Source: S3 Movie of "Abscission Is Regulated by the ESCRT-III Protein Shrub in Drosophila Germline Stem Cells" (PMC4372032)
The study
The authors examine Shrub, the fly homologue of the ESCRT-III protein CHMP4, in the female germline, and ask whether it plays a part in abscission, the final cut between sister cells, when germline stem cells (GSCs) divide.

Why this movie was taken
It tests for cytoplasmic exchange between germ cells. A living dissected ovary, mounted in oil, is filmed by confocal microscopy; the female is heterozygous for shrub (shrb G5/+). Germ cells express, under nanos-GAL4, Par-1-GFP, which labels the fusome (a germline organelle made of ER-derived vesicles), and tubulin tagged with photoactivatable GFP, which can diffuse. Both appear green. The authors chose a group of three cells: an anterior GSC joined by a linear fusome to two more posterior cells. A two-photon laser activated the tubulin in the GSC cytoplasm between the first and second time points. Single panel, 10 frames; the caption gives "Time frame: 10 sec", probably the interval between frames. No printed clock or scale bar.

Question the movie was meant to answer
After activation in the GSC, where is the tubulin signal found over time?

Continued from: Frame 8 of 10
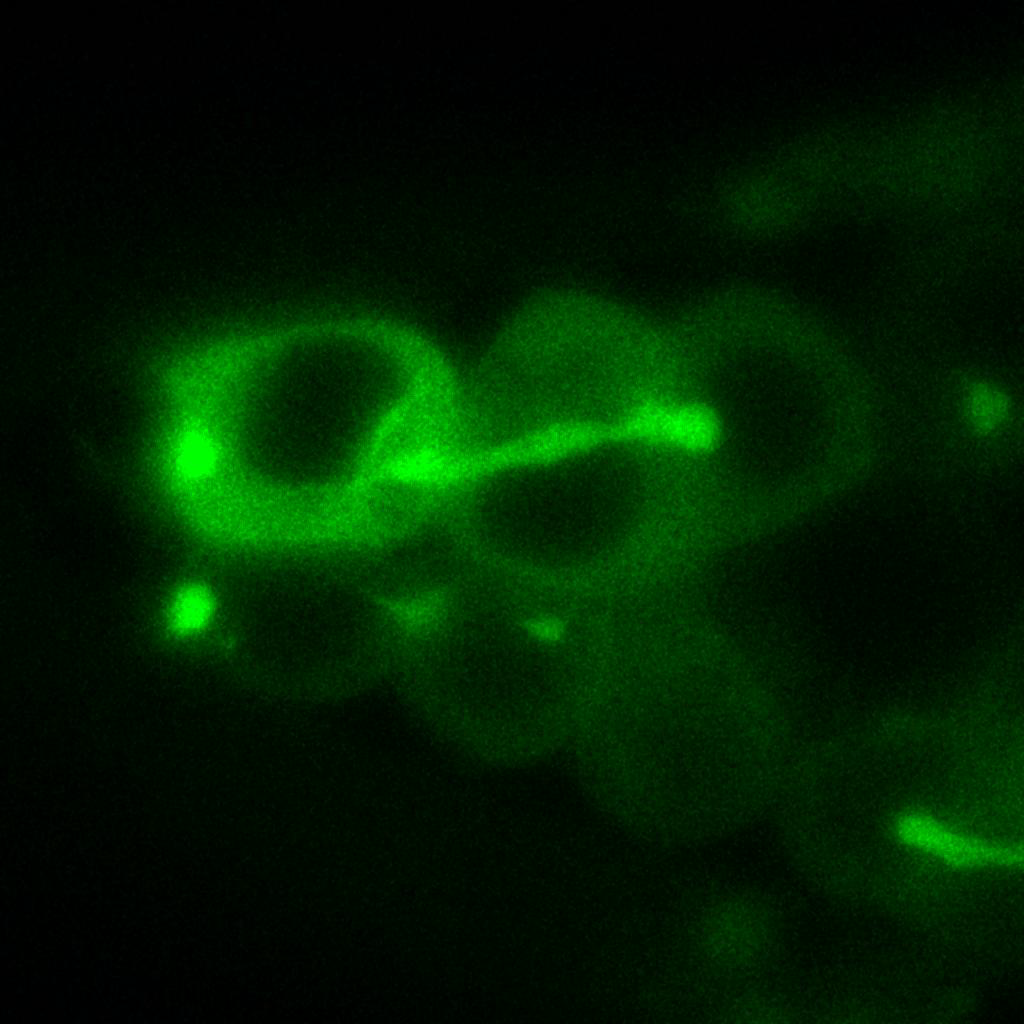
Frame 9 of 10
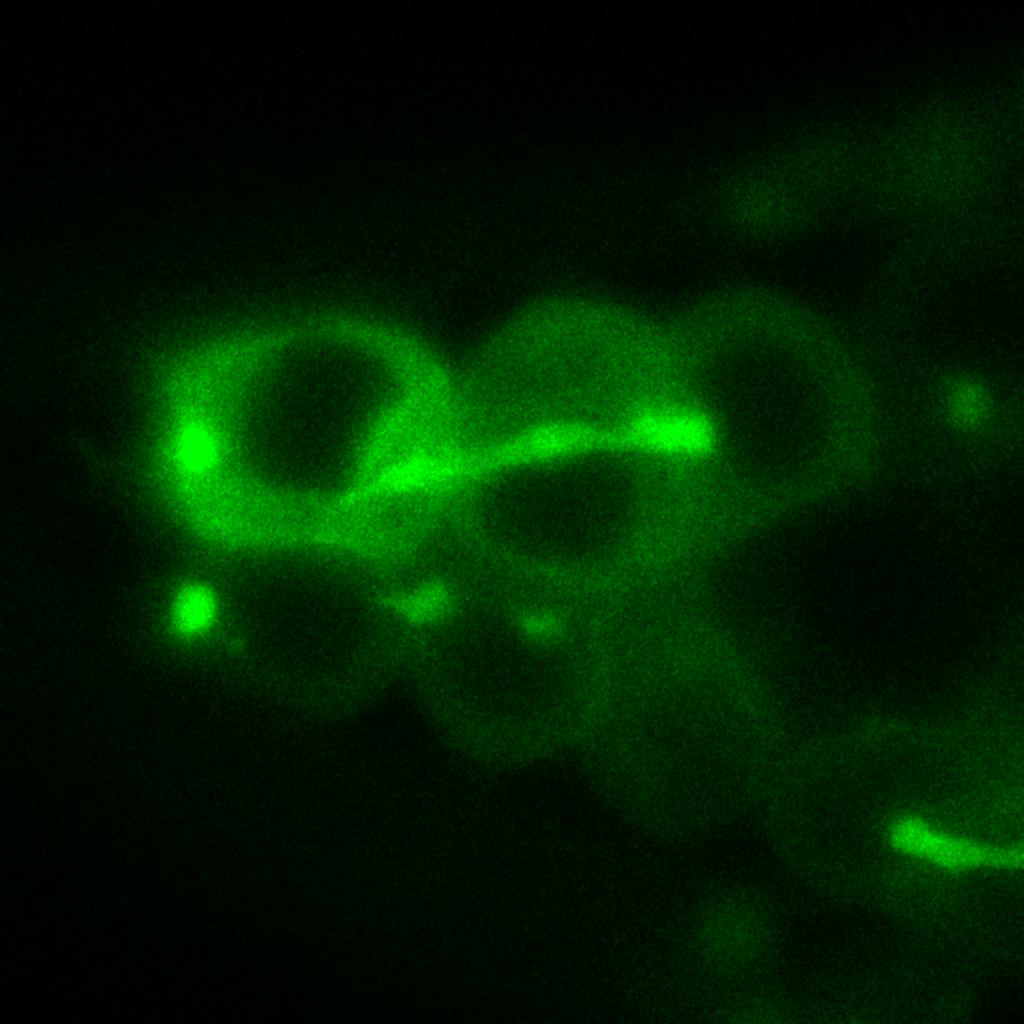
The tubulin gradient along the trio keeps flattening: the GSC is brightest, the second cell intermediate and the third faintest, but both followers are still gaining while the GSC dims slightly. The second cell rises on both sides of the fusome. The third cell takes one of its larger steps, brightening all around its dark nucleus until its rim outshines the unlinked neighbouring GSC and most cells outside the trio. Onward passage through a second open bridge is now well supported. The GSC's small loss fits export, although bleaching or focus could contribute. The neighbouring GSC stays dark, still arguing against spread by contact or stray light.

GSC cytoplasm has reappeared below the fusome at the cell's rear, supporting the view that its shrinkage last time came from a shifted plane, not drainage. The fusome still crosses into the second cell unbroken.

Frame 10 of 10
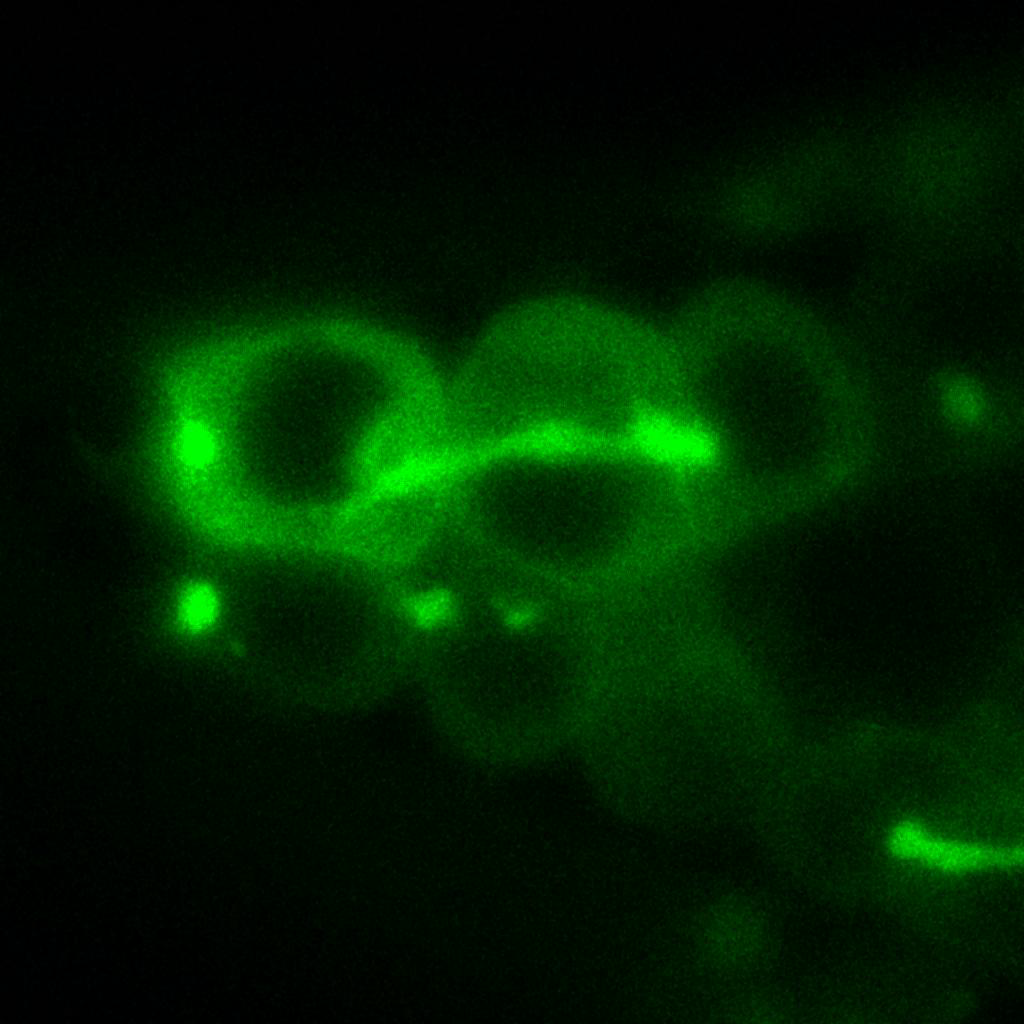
The trio ends the movie still sharing tubulin, and closer to equalising: the second cell's cytoplasm is about three times as bright as before activation and its gain is more than half the GSC's, while the third cell's is nearly a quarter. Both rose again in this last step. The third cell's rim has nearly doubled and is brighter than most cells outside the trio, which have hardly changed, so onward passage is well supported. The GSC dims slightly, as export would produce, though bleaching or refocusing could contribute.

The fusome still runs unbroken across the GSC's rear border; its altered swollen end probably reflects the plane and the added cytoplasmic signal. With the touching, unlinked GSC still dark, the simplest reading is that both bridges are open and abscission is incomplete along the chain. Some wild-type pairs also share cytoplasm, so the unusual feature is a GSC tied into a three-cell chain, as expected if reduced Shrub delays or blocks the cut. Such stem cysts were found in 70% of shrub G5/+ germaria in other work [PMC4312039]. This single movie cannot show that Shrub loss is the cause.

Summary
Germline stem cells (GSCs) divide at the niche and normally cut off each daughter after a delay, with ESCRT-III completing abscission. Until then, a fusome-filled bridge can carry cytoplasm. Here Par-1-GFP showed a fusome extending from one GSC through a second cell to a third. Taking 10 s per frame, activated tubulin was throughout the GSC cytoplasm by frame 2 (about 10 s), brighter at the niche side, and evenly spread by frame 5 (40 s), while its nucleus excluded it. From frame 3 (20 s) to the end, the second cell's cytoplasm brightened in every frame, on both sides of the fusome. The third cell began to rise at about frames 4–5 (30–40 s), was clear by frame 6 (50 s) and kept rising to frame 10 (90 s). At the end, the second cell had gained more than half as much signal as the GSC and the third nearly a quarter. Tubulin probably diffuses quickly within each cell but more slowly through the bridges. A neighbouring GSC touching the source stayed dark. The fusome showed no cut, and no cell visibly divided.

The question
After activation, tubulin signal is found first in the GSC cytoplasm, then in the second cell, then in the third, so all three share cytoplasm. Frames 1 and 2 give the baseline and activation; frames 3–10 show the second cell's gain; frames 6–10 show the third cell's. From frame 1 to 10 the second cell's cytoplasm brightens about threefold and the third's nearly doubles, while most cells outside the trio stay level. The dark, touching GSC argues against light spill. In the paper's wild-type movies, one GSC passes tubulin to its cystoblast (S1, reaching about two-fifths of the GSC's gain) and another passes almost none (S2), showing that the assay can report both open and closed bridges. Focus shifts limit exact measurement. The movie supports open bridges along a three-cell chain, but one chain cannot show that reduced Shrub kept them open; elsewhere, 70% of shrub G5/+ germaria contained such stem cysts [PMC4312039].

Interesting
1. Tubulin evens out within the GSC in about 40 s, whereas between GSC and second cell the gap in gained signal only about halves between 30 and 90 s. The fusome or a constricted bridge may restrict flow. I am fairly sure of the difference in speed, but not of its cause. Fitting exchange rates for tracers of different sizes, with bridge width measured by electron microscopy, would test this.

2. The GSC loses less signal in this plane than the other two cells gain, and it was still brightening at frames 3–4. Activated tubulin from above and below the plane probably supplies the rest. Confidence is moderate. Z-stacks summing each whole cell would show whether export balances import.

3. Behind the unlinked GSC, a small Par-1-GFP body moves nearer the fusome plug between frames 6 and 10, closing over a quarter of the gap, mostly in the last step, while its cell's nucleus shifts the other way. It could be fusome material travelling to join the plug, as Par-1 threads and vesicles move toward the plug in other GSC pairs [PMC8489027]. Confidence is low, since drift between planes could mimic it. Longer z-stack movies, with and without microtubules, would show whether they merge.

